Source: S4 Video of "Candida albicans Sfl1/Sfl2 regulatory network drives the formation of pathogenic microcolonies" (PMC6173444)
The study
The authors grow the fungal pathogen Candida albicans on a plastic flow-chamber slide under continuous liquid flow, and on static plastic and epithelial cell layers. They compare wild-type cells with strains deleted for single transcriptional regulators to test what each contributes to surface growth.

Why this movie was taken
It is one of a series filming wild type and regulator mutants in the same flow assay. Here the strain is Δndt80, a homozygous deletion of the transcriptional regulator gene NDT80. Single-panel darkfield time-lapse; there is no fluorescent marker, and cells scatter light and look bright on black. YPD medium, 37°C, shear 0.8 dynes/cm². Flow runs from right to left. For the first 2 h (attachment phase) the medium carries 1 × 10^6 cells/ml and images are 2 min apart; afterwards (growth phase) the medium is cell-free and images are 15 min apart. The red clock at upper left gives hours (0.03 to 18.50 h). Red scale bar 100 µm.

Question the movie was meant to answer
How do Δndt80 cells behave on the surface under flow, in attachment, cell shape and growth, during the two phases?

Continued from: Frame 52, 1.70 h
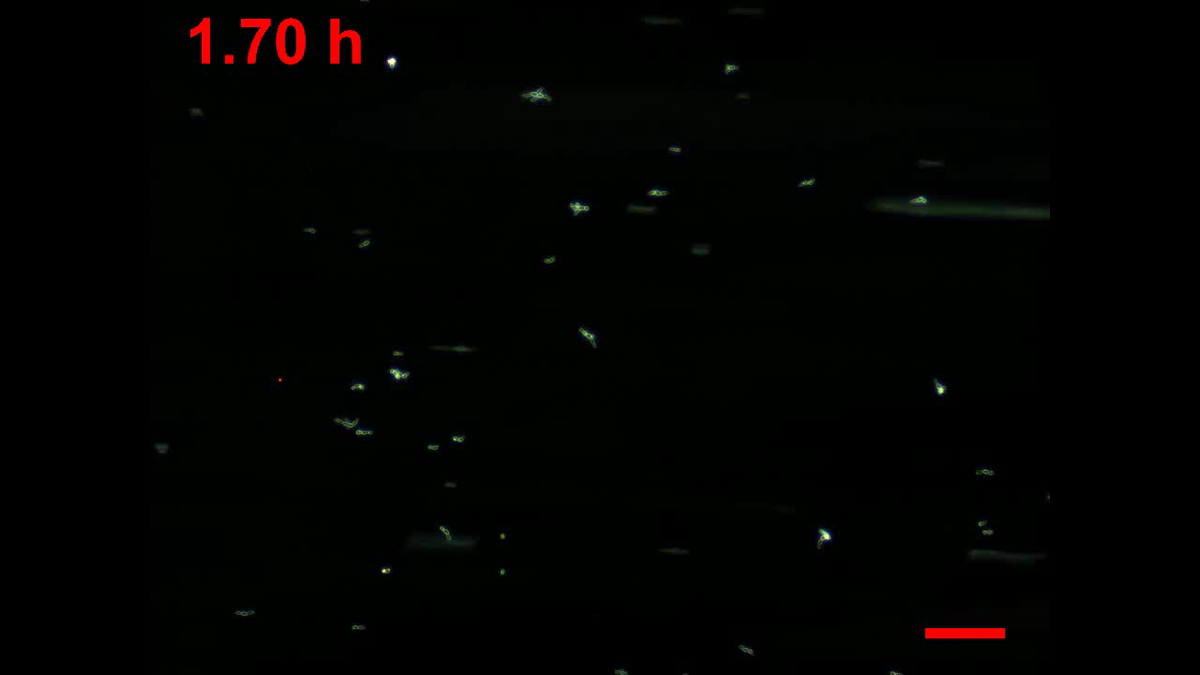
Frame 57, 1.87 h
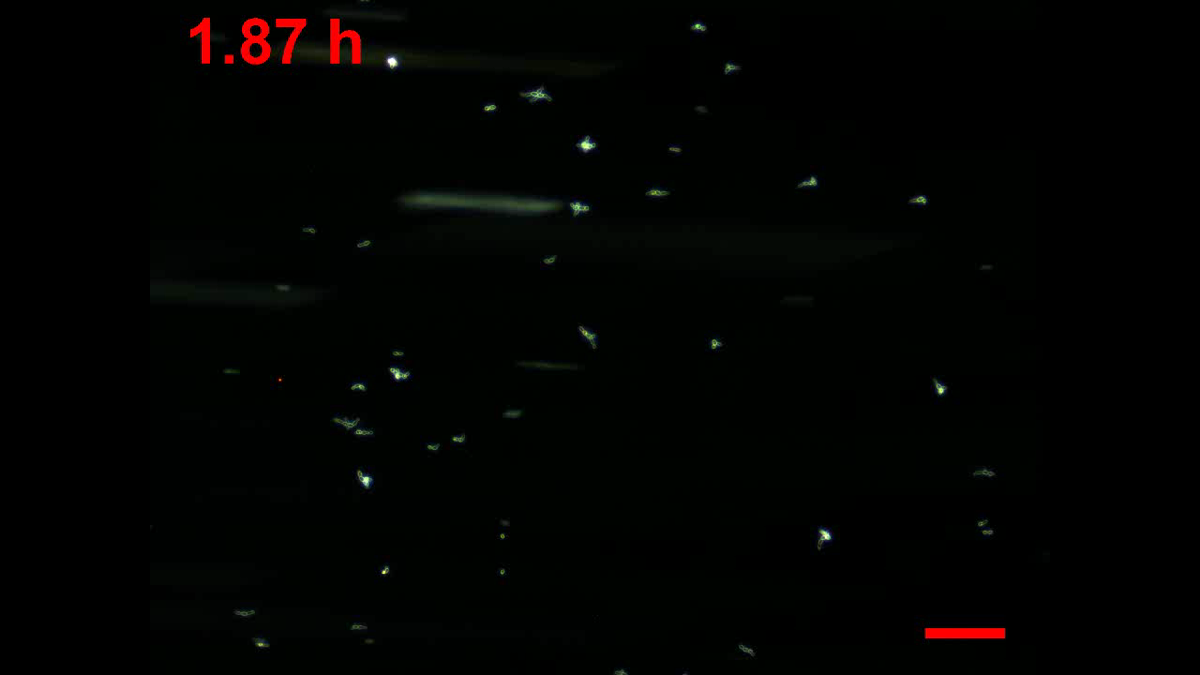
Δndt80 cells are adding to the surface faster than they leave as the attachment phase nears its end. About 31 of 32 sharply resolved bodies hold their places over these ten minutes, including every large bright clump, so small size is not a requirement for retention. The two chains untested at 1.70 h have also held. The clear interior loss is a short oblique chain on the lower flow side, gone between 1.77 and 1.80 h.

Capture supplies two proven additions: a small group near the upper flow edge from 1.77 h and a bright clump, about 25 µm across, from 1.80 h. It landed whole, again as cells joined in suspension. Another clump stopped upstream at 1.77 h but was gone by 1.80 h, so contact often fails to become adhesion. Four sharp bodies, one a bright clump, appear only at 1.87 h and are untested.

Residents keep budding with daughters attached. A chain near the lower flow edge on the outlet side and several inlet-side bodies have enlarged in place, the budded yeast there by about a quarter, while pairs elsewhere are unchanged. No hyphae are evident.

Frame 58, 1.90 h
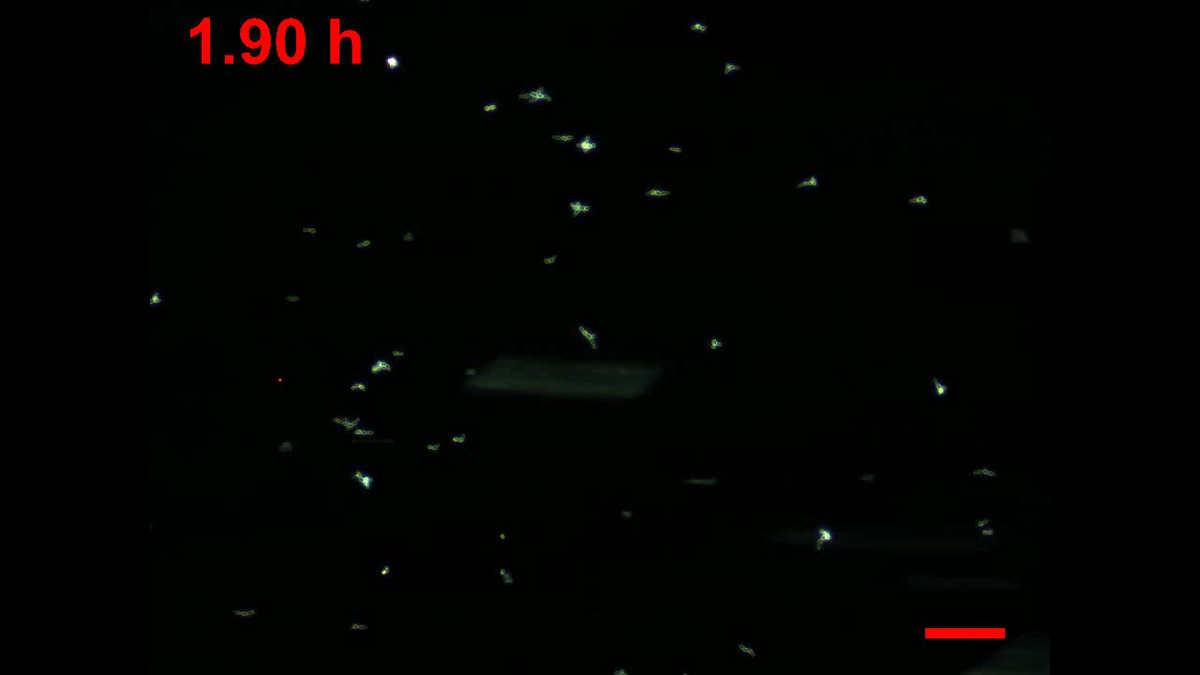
Δndt80 cells still hold their places against the shear just before the attachment phase ends. One bound clump, however, has slipped. This several-cell group on the outlet side shifted about 25 µm downstream and reversed its arch, and its new upstream end lies about where its downstream end was. It probably flipped over on contacts at that end, although two minutes also allow release, rolling and re-capture. Its cells stayed together, so cell–cell links outlasted most of its grip on the plastic.

No established resident has detached. The small bright group near the lower flow edge has gone, but it was seen only at 1.87 h and its hold was never proven; the other three arrivals of 1.87 h have stayed.

Capture adds a chain about 25 µm long, just downstream of a bright resident clump. That clump keeps its outline, so the chain probably came from the flow rather than being shed, and it appeared too fast for budding. A compact group at the outlet edge is also new. Both holds are untested. Residents show no evident hyphae or measurable growth in two minutes.

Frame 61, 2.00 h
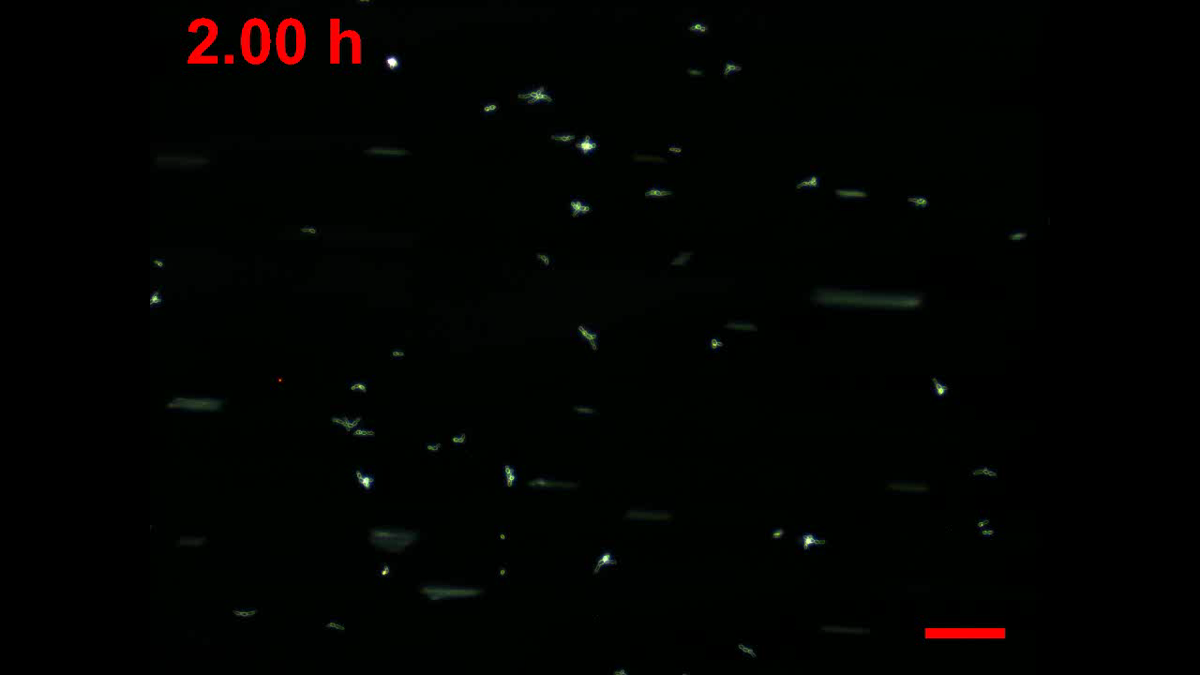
As the attachment phase closes, Δndt80 cells mostly stay bound, but several groups are yielding to the shear. By 1.97 h, a bright clump on the lower inlet side has swung its dense mass about 20 µm downstream while its thin chain stays near its old place, probably its anchor. A short chain near the lower flow edge has also shifted about 30 µm.

Between 1.97 and 2.00 h, a bright outlet-side clump and a pair detach, and a mid-field pair flips. A clump that landed by 1.93 h disappears as one of matching shape appears about 190 µm downstream, probably the same clump released and re-caught. These near-simultaneous changes could reflect a brief flow disturbance, or chance.

About 32 of 35 or so residents remain near their places, including both arrivals untested at 1.90 h. A bright group captured by 1.97 h has already rotated across the flow, so its hold is weak. Residents still show no evident hyphae, leaving the surface seeded mainly by capture.

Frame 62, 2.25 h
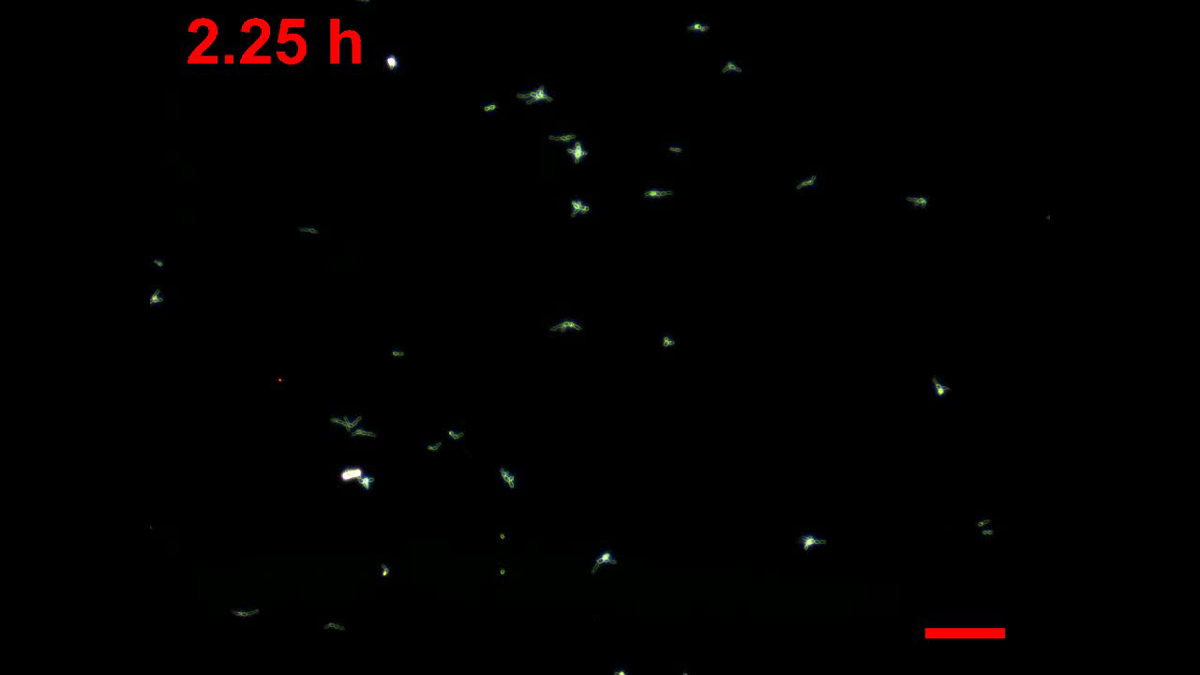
With the feed now cell-free, the Δndt80 population depends on retention and growth. No streaks of passing cells remain, so large-scale capture has ended.

About 30 residents persist, but four established small groups have detached over these 15 min, along with about three bodies that had only just touched down at 2.00 h. Others have yielded: a mid-field chain has swung from oblique to lying along the flow, a bright clump has slipped about 15 µm downstream, and a small group sits about 60 µm downstream of a vanished one, probably the same cells re-caught. Cell–cell links thus still outlast some holds on plastic.

The budding that began during attachment continues without any supply of new cells. Several anchored chains, including the pair on the lower outlet side, are 3–4 µm longer in place, and chains held since 0.57 h have about doubled their projected area. Capture cannot explain this now. Some pairs have not lengthened, and no clear hyphae are evident. A smooth, intensely scattering rod beside one clump does not resolve into cells and is probably debris.

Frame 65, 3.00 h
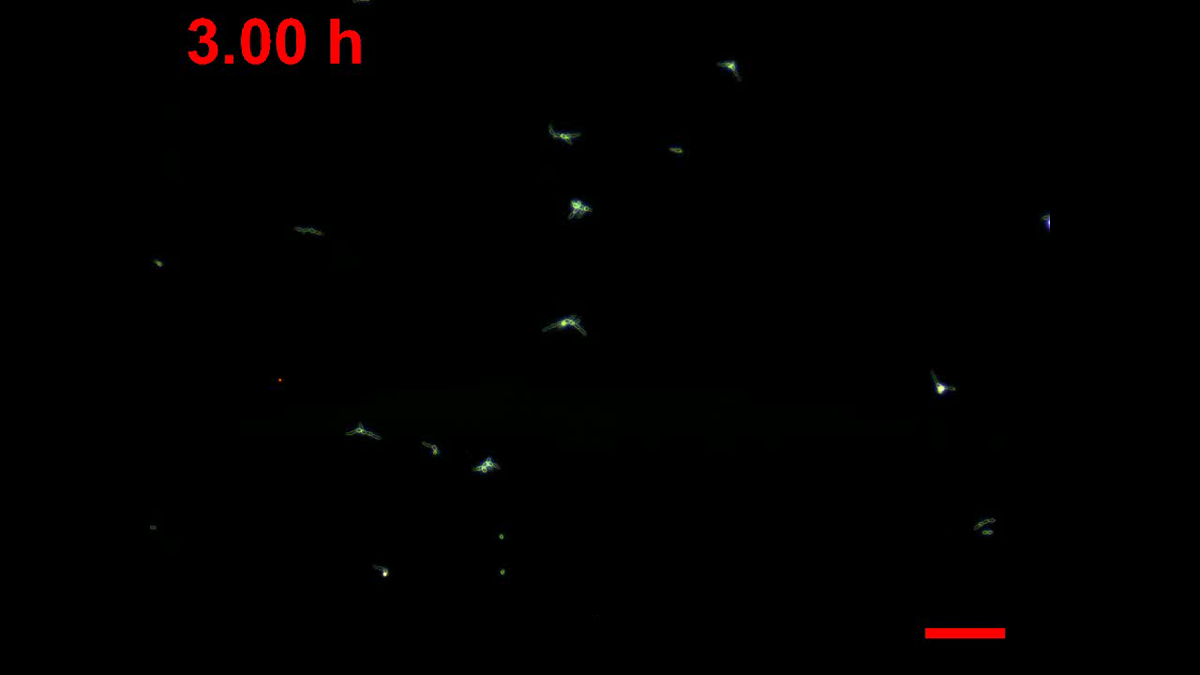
Loss now outpaces growth in the Δndt80 population: only about half of the bodies present at 2.25 h remain. Roughly ten go by 2.50 h, only a few by 2.75 h, and about eight more by 3.00 h, from a compact pair to the brightest clumps. With cell-free feed, these losses are scarcely replaced. Two groups that settled by 2.50 h, probably shed elsewhere and re-caught, have also gone by 3.00 h.

Survivors keep growing. The arched mid-field chain extends from about 38 to 54 µm at both arms. A chain toward the outlet, founded by the single yeast bound since 0.13 h, goes from about 24 to 36 µm, and other groups push out new arms. Jointed, stepwise lengthening fits budding with daughters staying attached; some segments look elongated, perhaps pseudohyphal, but no clear hyphae are evident. Other pairs barely lengthen.

Growth may work against retention, since longer arms catch more drag if new cells add few anchors. One multicellular clump has shifted about 30 µm downstream and turned between 2.75 and 3.00 h.

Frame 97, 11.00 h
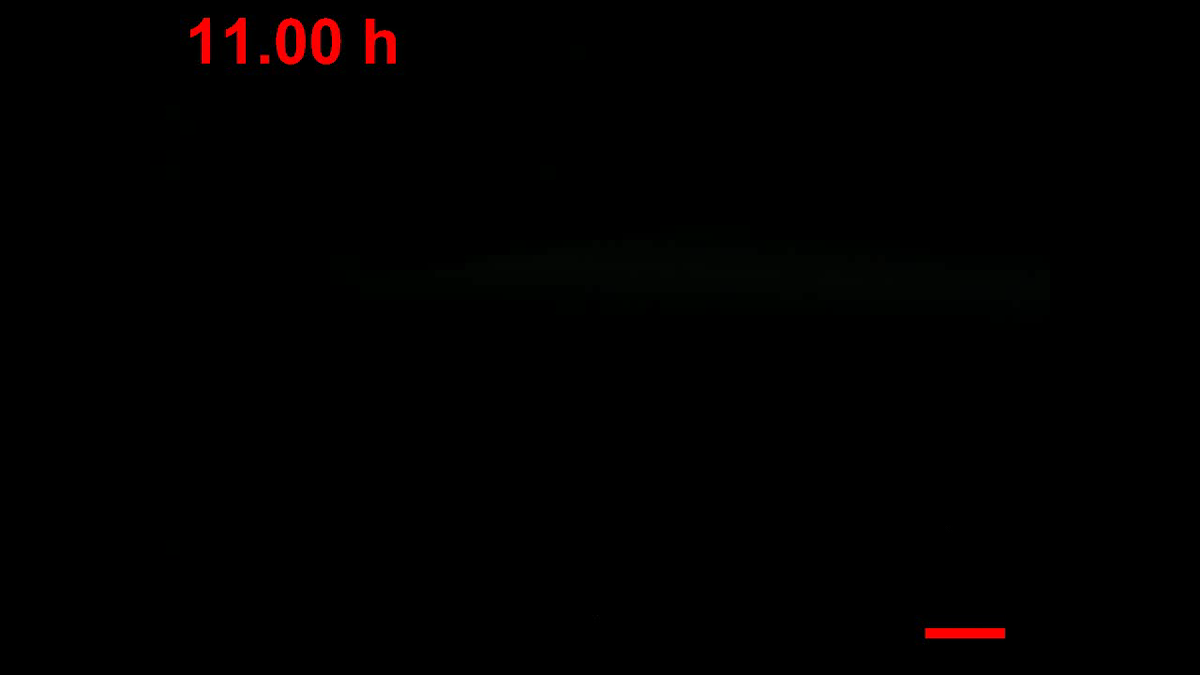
The Δndt80 founders lose their foothold early and in steps. Of about 17 bodies bound at 3.00 h, only about seven remain by 3.25 h, one of them having slipped about 35 µm downstream; five are left at 3.75 h, four at 4.00 h and none at 4.25 h. The branched clumps and single yeasts are among the first to go.

The last survivors were still growing: the outlet chain reached about 43 µm with side arms by 3.50 h and was gone by 3.75 h, and the pair on the lower outlet side lengthened from about 26 to 39 µm by 4.00 h, then vanished. Failed retention, not failed division, therefore emptied the surface. Probably the chains gained drag faster than firm anchors. In related work with this kind of flow cell, filamentation supports the adhesins that maintain attachment (PMC6707306), so missing hyphae may contribute.

Later settlers found no colony. A star-shaped group present at 3.25 h is gone by 3.50 h, and a compact body stays only from 4.75 to 5.50 h. A bright club about 26 µm long holds from 8.50 to 10.50 h, slipping downstream twice without enlarging, so it is inert cells or debris. At 11.00 h only a faint, unresolved band lies along the flow.

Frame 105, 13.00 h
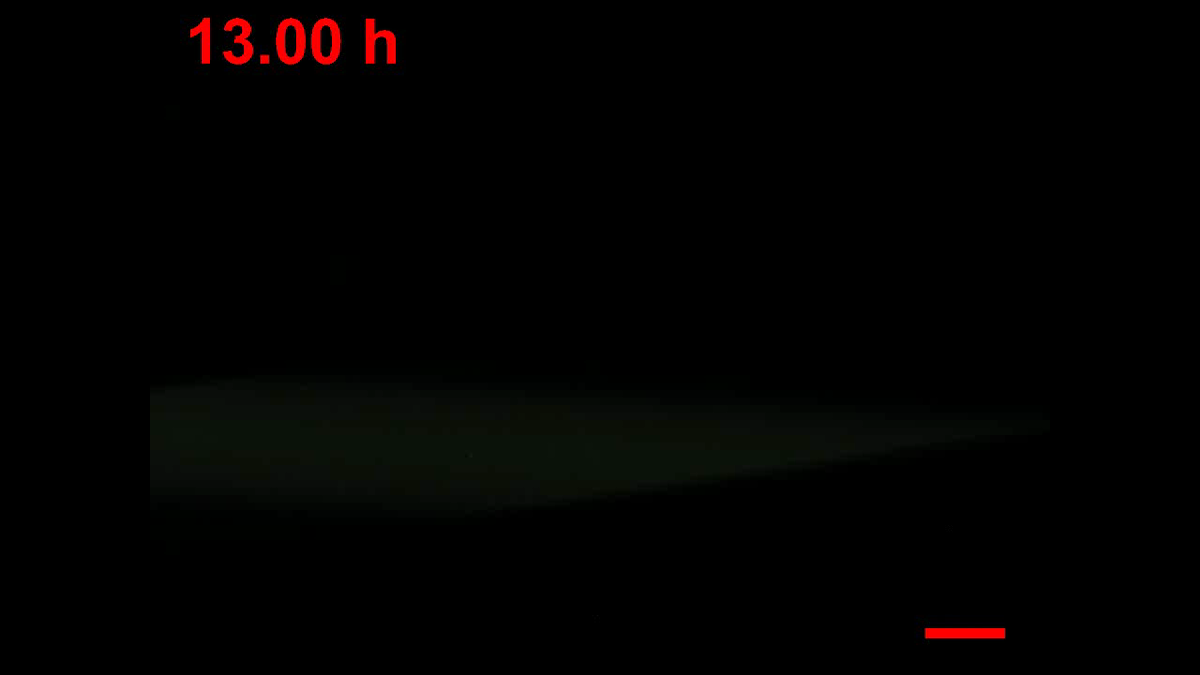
The plastic remains uncolonised by Δndt80 cells, so the loss seen at 11.00 h was lasting and no regrowth has followed. One sharply resolved body, about 15–20 µm across and probably a small group of cells, lies near the lower flow edge at 12.00 h, but it is absent from that site at 13.00 h. It was probably shed upstream and touched down briefly, or was moving slowly near the plastic; either way, it founded no colony.

The diffuse band changes place, breadth and shape between images, from roughly 75 µm to over 150 µm across, and always runs along the flow. This argues against a fixed colony. It fits out-of-focus clumps or a loose strand in the stream, perhaps released by cells still multiplying upstream, although bubbles or stray scatter could look similar. If it is cellular, the mutant can still proliferate elsewhere in the system, which would further support weak retention, rather than failed growth, as the defect here. No hyphae can be resolved.

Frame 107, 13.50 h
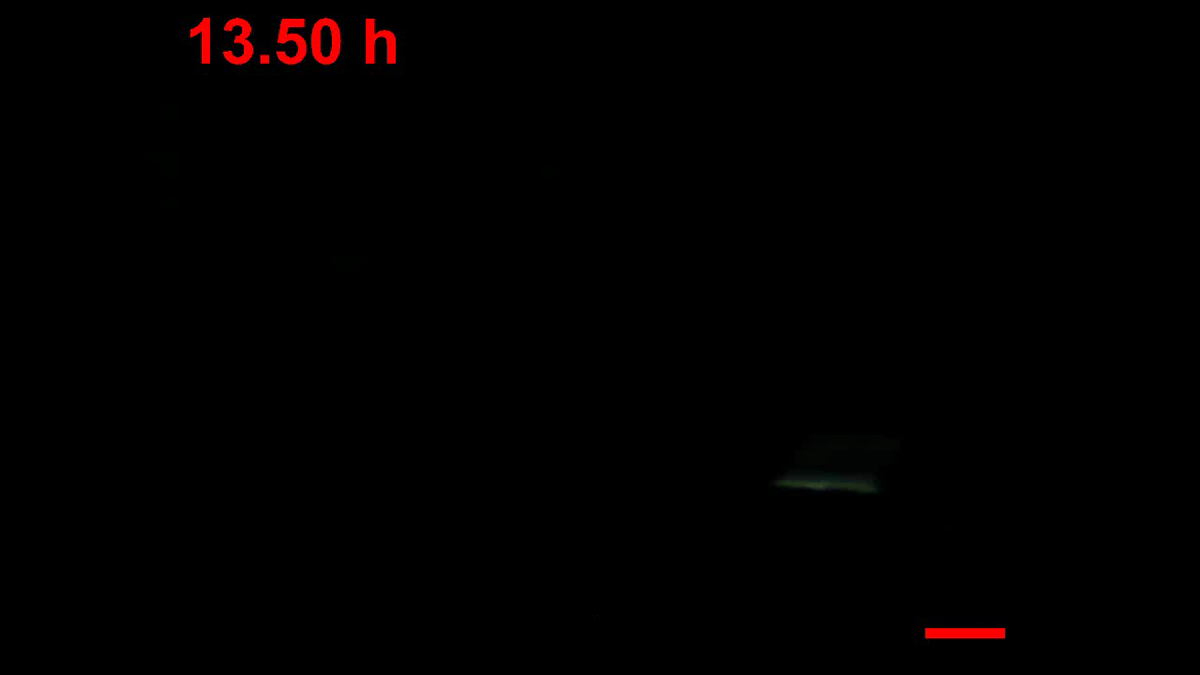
The Δndt80 cells still have no foothold, but material that is probably cellular is passing over the bare plastic. At 13.50 h one body is caught as a streak about 130 µm long along the flow, with a bright line at one side and a fainter slanted sheet beside it, together spanning about 70 µm across the flow. The abrupt ends and similar length across its breadth fit one object carried along during the exposure, in the same way that cells drew streaks up to roughly 90 µm long at 0.03 h. It is therefore probably a loose, oblique clump or strand, far larger than a single yeast.

The feed is cell-free, so if this is cellular it was probably released by cells growing upstream, strengthening the idea that proliferation and cell–cell cohesion outlast adhesion to plastic; debris or a bubble remains possible. The broad band of 13.00 h has gone, confirming that it was no fixed colony. No bound cells or hyphae can be resolved.

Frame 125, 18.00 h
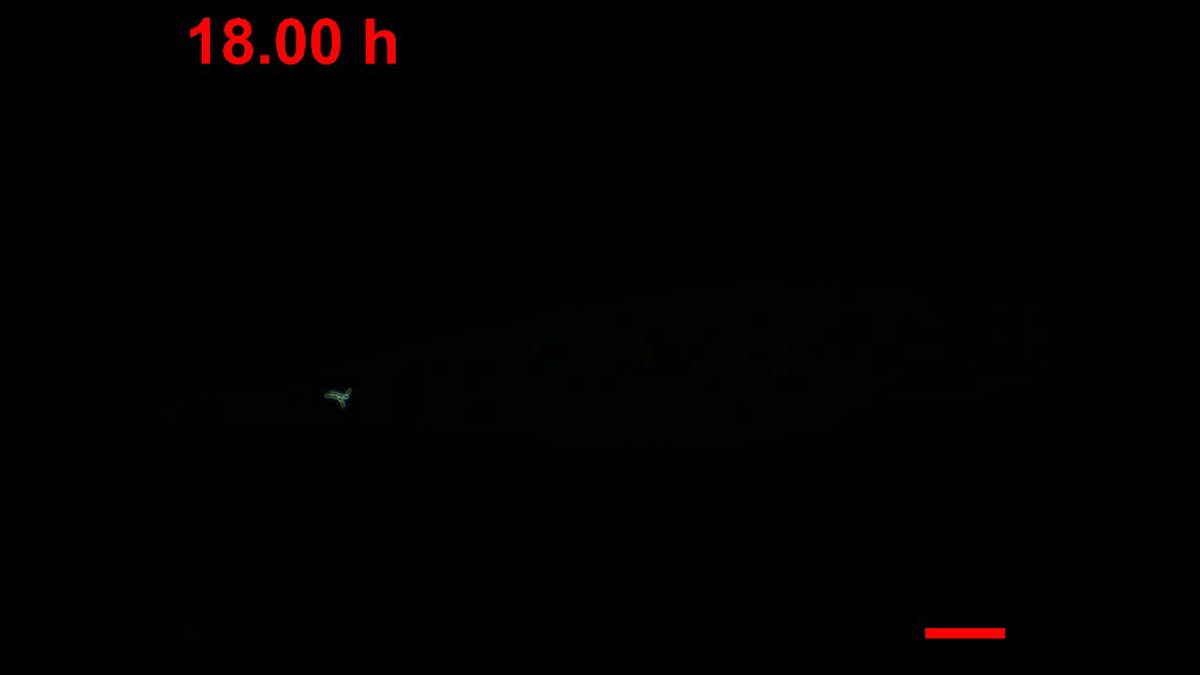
A few Δndt80 cells have regained a small foothold on the otherwise empty plastic and are multiplying there, showing that adhesion is weak but neither it nor division is abolished. A cell pair about 12 µm long settles by 15.25 h; by 15.75 h that site is empty and a similar pair lies about 130 µm downstream, probably the same cells released and re-caught. This pair then keeps its place until 17.00 h while buds lengthen it from about 13 to 23 µm. Between 17.00 and 17.25 h the group slips about 20 µm downstream with its size almost unchanged, which favours the same cells over a replacement, and then holds and branches to about 35 µm by 18.00 h. Its projected area grew roughly fivefold in 2.25 h, a doubling about every hour.

The arms are short, elongated cells joined at their ends, perhaps pseudohyphal; no long hyphae are evident.

With cell-free feed, the settlers probably came from cells growing upstream. Another streak about 105 µm long along the flow at 16.50 h supports continued shedding; the broad haze at 18.00 h may be an unfocused strand but resolves no cells. One small group after 18 h is rare re-seeding, not a biofilm.

